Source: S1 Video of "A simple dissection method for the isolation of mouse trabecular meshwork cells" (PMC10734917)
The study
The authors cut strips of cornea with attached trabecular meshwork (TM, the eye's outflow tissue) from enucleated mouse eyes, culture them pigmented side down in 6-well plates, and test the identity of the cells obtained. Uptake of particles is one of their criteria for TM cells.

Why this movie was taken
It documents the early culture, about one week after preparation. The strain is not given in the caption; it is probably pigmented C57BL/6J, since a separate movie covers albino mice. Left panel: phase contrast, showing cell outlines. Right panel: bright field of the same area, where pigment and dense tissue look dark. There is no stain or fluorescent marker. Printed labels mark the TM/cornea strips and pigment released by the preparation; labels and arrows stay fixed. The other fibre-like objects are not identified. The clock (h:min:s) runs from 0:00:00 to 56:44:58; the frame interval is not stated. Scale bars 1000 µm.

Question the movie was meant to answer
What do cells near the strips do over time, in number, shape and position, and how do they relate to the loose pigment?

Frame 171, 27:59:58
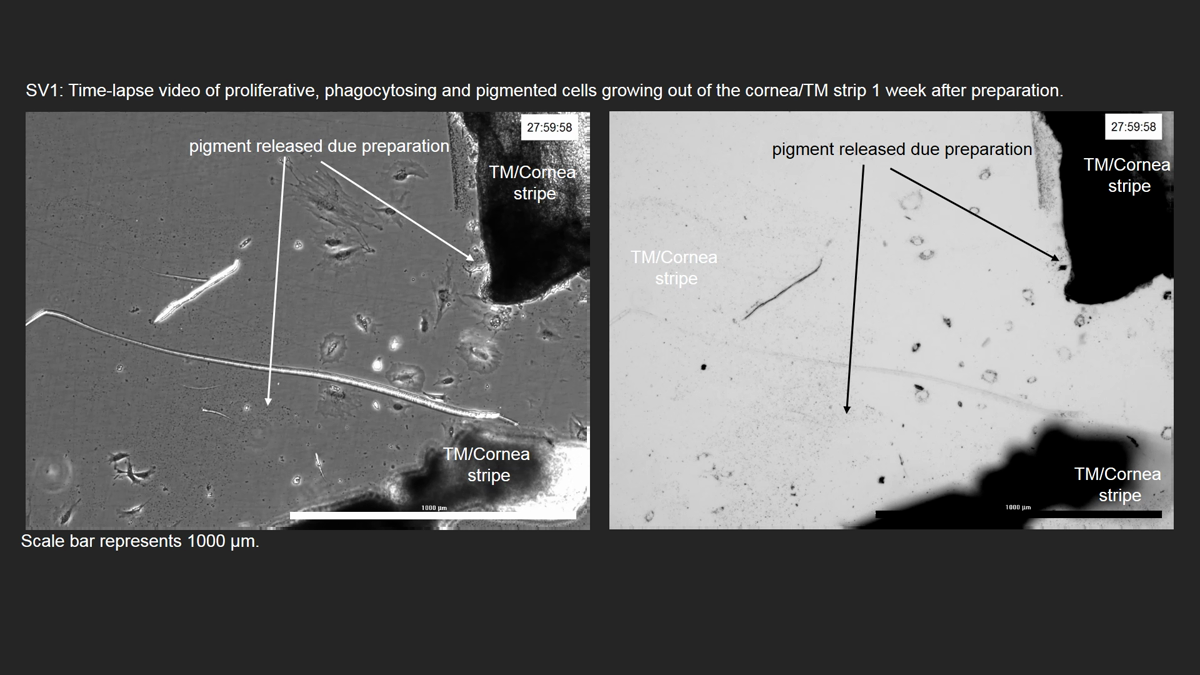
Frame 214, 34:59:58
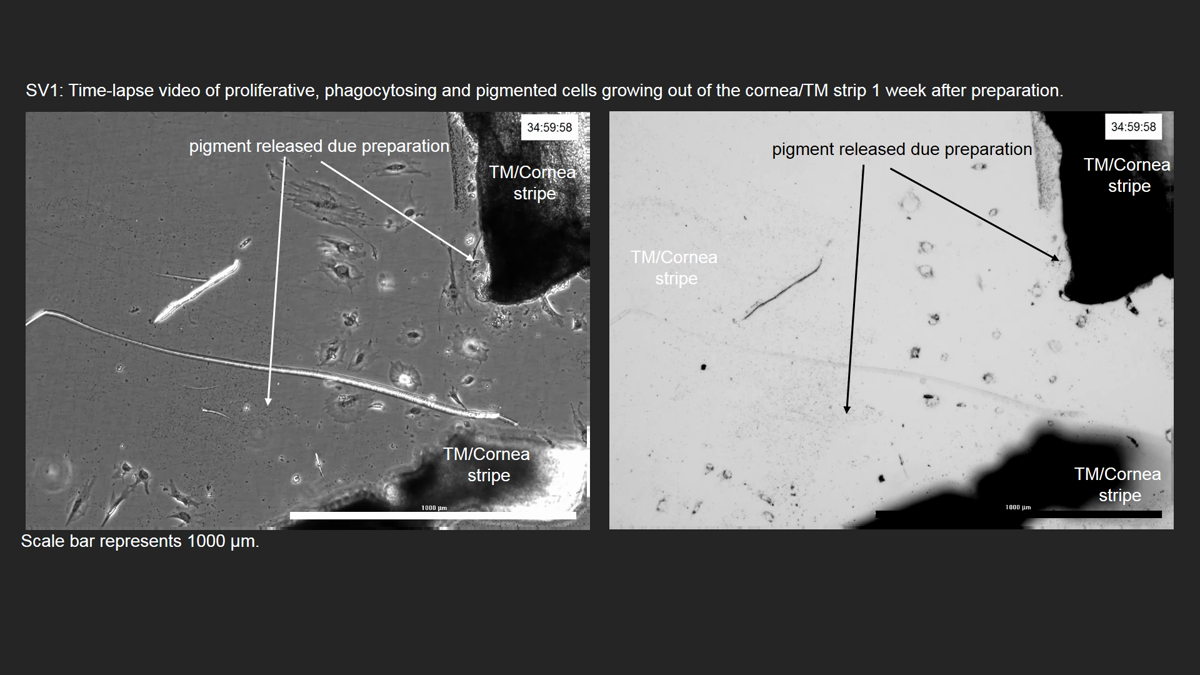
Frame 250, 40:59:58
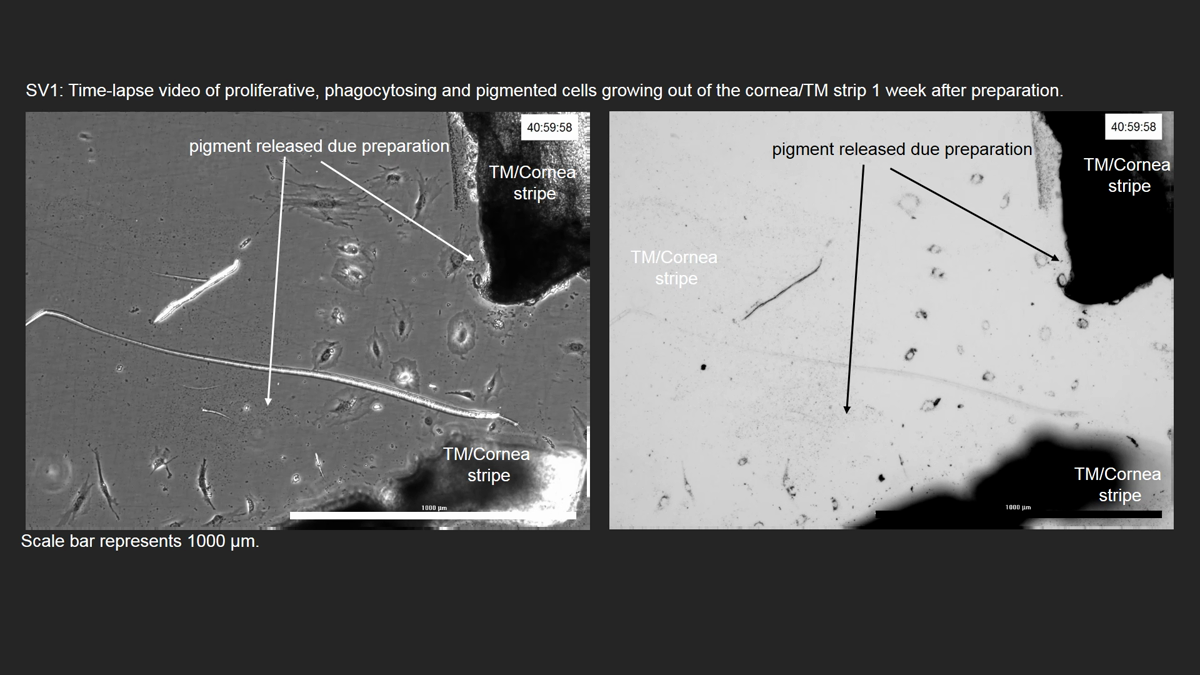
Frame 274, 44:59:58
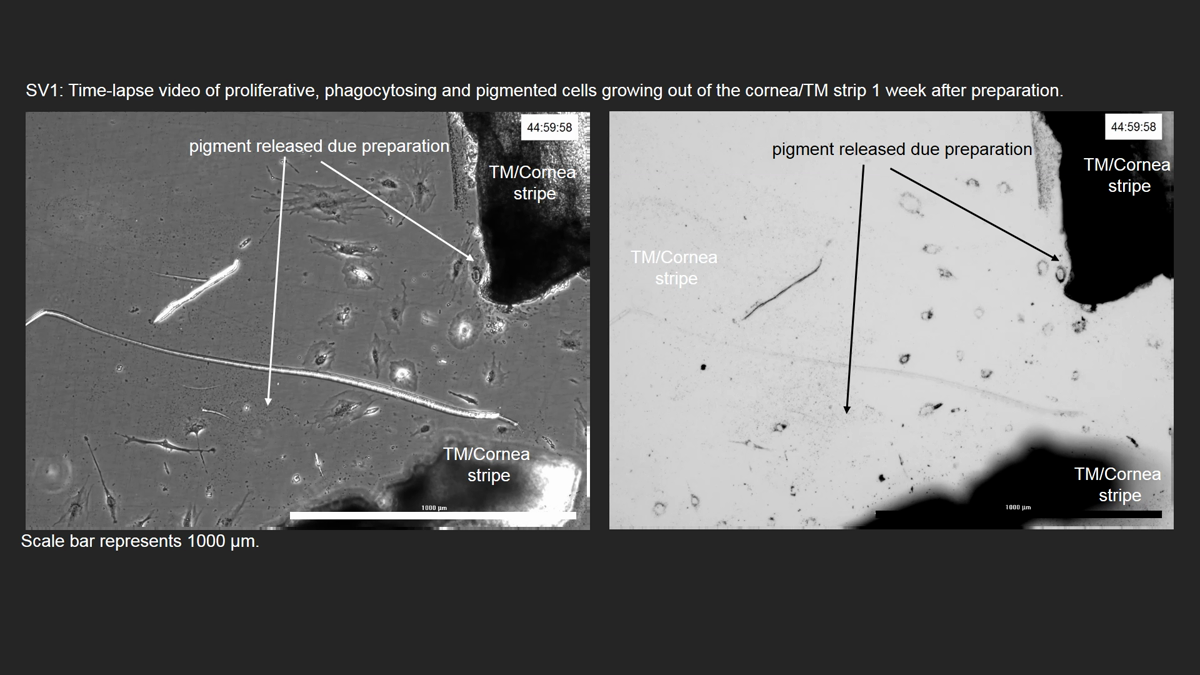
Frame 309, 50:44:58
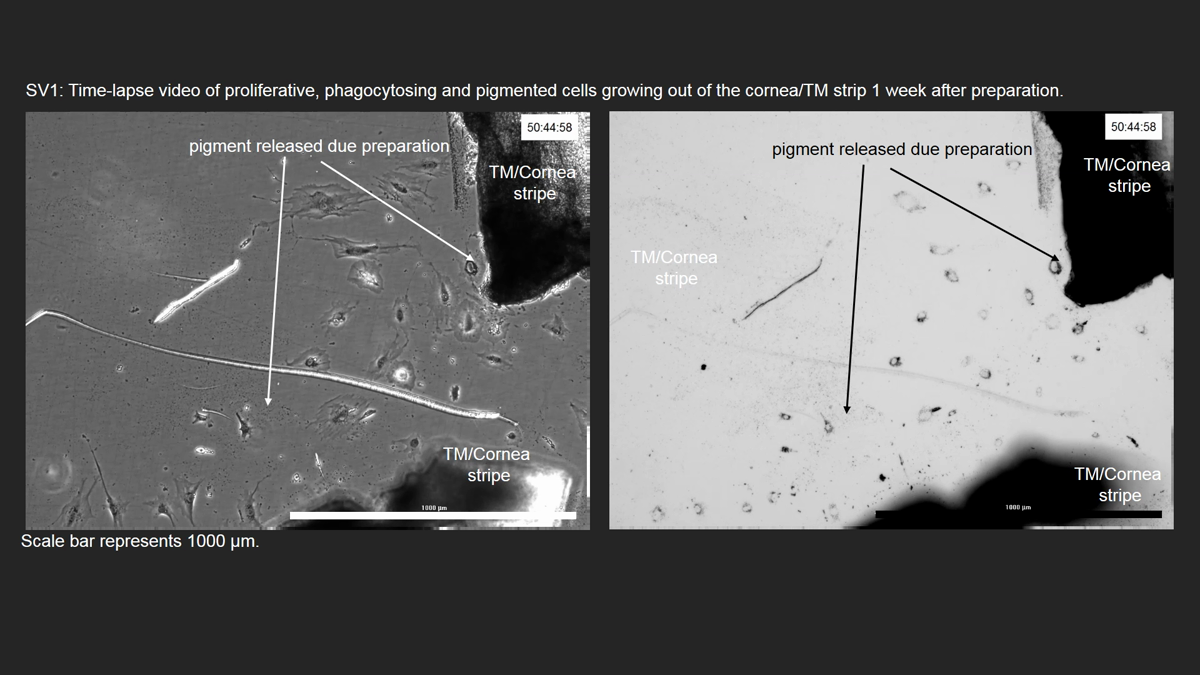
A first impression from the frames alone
A cell turns a large pigment rod for about a day and a half without visibly engulfing it. Seen: the rod keeps its place and angle through the early frames. It starts to swing once the flat cell reaches it (about frames 138-158) and then changes angle repeatedly: near horizontal, oblique, near horizontal, oblique, and upright by frames 335-345. It stays straight and sits at the side of the ring, not inside it. Known: phagocytes can stall on targets that are too long, and actin flow can move and turn surface-bound particles. Inference: this may be frustrated phagocytosis or continued surface handling, which would set a size limit on uptake while fine granules disappear. It also shows that adhesion and transport need not mean internalisation, a caution for using particle association as a TM criterion.

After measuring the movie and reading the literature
Cell spins, then drags, a large dark rod
In one movie, one flat cell reaches one dark rod about 32 micrometres long, wiggles it, turns it back and forth on the spot and then drags it about 100 micrometres over roughly a day; the film cannot show whether the rod ends up inside the cell, and part of the case for 'not engulfed' rests on taking the pigment ring around the nucleus for the edge of the cell.

This is one rod and one cell in one movie, and whether the rod is ever inside the cell cannot be tested here. Within that limit, the observation holds.

A dark rod lies under the long fibre, about 32 by 13 micrometres on the movie's own scale bar. From frame 8 to 108 it does not move: its angle varies by 0.2 degrees SD and its centre by 0.1 pixel. A broad flat cell with a ring of pigment creeps toward it. When the cell's thin front margin arrives, at about frames 110-116, the rod begins to jitter. That is earlier than the first reader's 138, because bright field hides the thin margin. From frame 148 the rod swings more than 100 degrees, swings back within about 45 minutes at frames 174-179, and turns on, with its centre almost fixed. A floating cell passes during that one swing-back and may have helped. From about frame 194 the rod is dragged some 100 micrometres, still turning; a last 80-degree turn leaves it upright by frame 336. Static objects neither blur nor shift with it.

The reading built on this is weaker. The ring is pigment around the nucleus, not the cell edge, so lying beside it does not mean lying outside the cell. By eye, the rod straddles the cell corner at frames 179-194 and lies within the spread outline from about 206. Its bright phase rim falls from about 30 to 9 grey levels near frame 224 while focus controls hold. Wrapping would do that. But the same measure also dips at frames 139-175 and partly recovers at the end, so it does not prove uptake. Rod and ring also move together only loosely (r 0.27, 0.19). No cup is seen and the rod is far shorter than the cell, so a size limit is not shown. The rod may not even be melanin; its banded interior would suit a cut hair fragment.

The albino movie holds no matching rod. One splinter there is overrun without turning visibly, so contact need not move debris.

The source text and figures read report pigment uptake but not this rod. The nearest opened paper shows macrophages shovelling stuck bacteria off a surface; others show macrophages bending or stalling on fibres and human TM cells sending lamellae to vesicles. What is left is a single new case of a known kind of handling. It also cautions that long contact is not proof of uptake. Confocal sections with an outside-only label would decide it.

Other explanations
1) Drift, focus change or display artefact: static objects stay put and sharp while the rod moves. <2%. 
2) Medium flow or a bump by a floating cell: for, a floating cell passes at about f177-178 during the fast swing-back, so a part in that one swing is open; against, no movement for about 17 h before contact and many later turns. <5%. 
3) Frustrated (partial) phagocytosis: for, long handling without joining the ring; against, no cup seen, rod shorter than the cell. About 20%. 
4) Completed uptake after about f224, rod turning inside: for, rim loss and position within the outline; against, rim partly returns at f333-347 and rod never joins the ring. About 25%. 
5) Passive crawling over or under the rod, no uptake programme: for, pivot on the spot and late drag; against, nothing decisive. About 30%. 
6) Active surface handling without wrapping: about 20%. 
Separate question: the rod may not be melanin. A row of bright spots inside a rim would also suit a cut hair fragment. Composition was not tested, and if it is hair the 'pigment size limit' reading falls.

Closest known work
Nearest opened: PMC3791455, macrophages hook surface-bound E. coli and push a lamellipodium underneath to free them. Same: lamella-led freeing of a stuck object. Differs: bacteria, minutes, uptake completed. 
PMC12998087 (opened): NR8383 macrophages apply bending and rotational force to long fibres; uptake stalls if too long and rigid. Differs: thin nanowires, cups/pseudopods seen. 
PMC6549298 (opened): asbestos in RAW 264.7 cells; partial internalisation of fibres >10 um shown by confocal, most cells alive at 24 h. Differs: internalisation tested. 
PMC7693753 (opened): human TM cell lamellipodia move to and engulf extracellular vesicles. Same tissue cell; small targets. 
PMC3329506 (opened): TM cells engulf pigment, shown by EM; no rods in the passages read. 
PMC3724483 (abstract only): length threshold for frustrated phagocytosis with silver nanowires. 
Left as new: one instance, in a mouse TM-strip outgrowth, of a 32 um rigid object pivoted and then dragged for about a day.

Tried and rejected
Drift, focus and duplicate-frame artefacts checked and rejected. Rotation locked to the ring: not supported (r 0.27, 0.19). Phase-rim loss as proof of internalisation: rejected, since the same measure dips at f139-175 and partly recovers at the end. Size limit as an explanation: not supported, as no graded sizes were measured. Comparators, by eye only: a dark bar within another cell's ring at f300-345, origin and uptake not seen; a small dot that tilts and moves from about f304 near the same cell's margin; an overrun albino-movie splinter that does not turn. A full count of all contacted particles was not made. Literature searches gave no direct match.

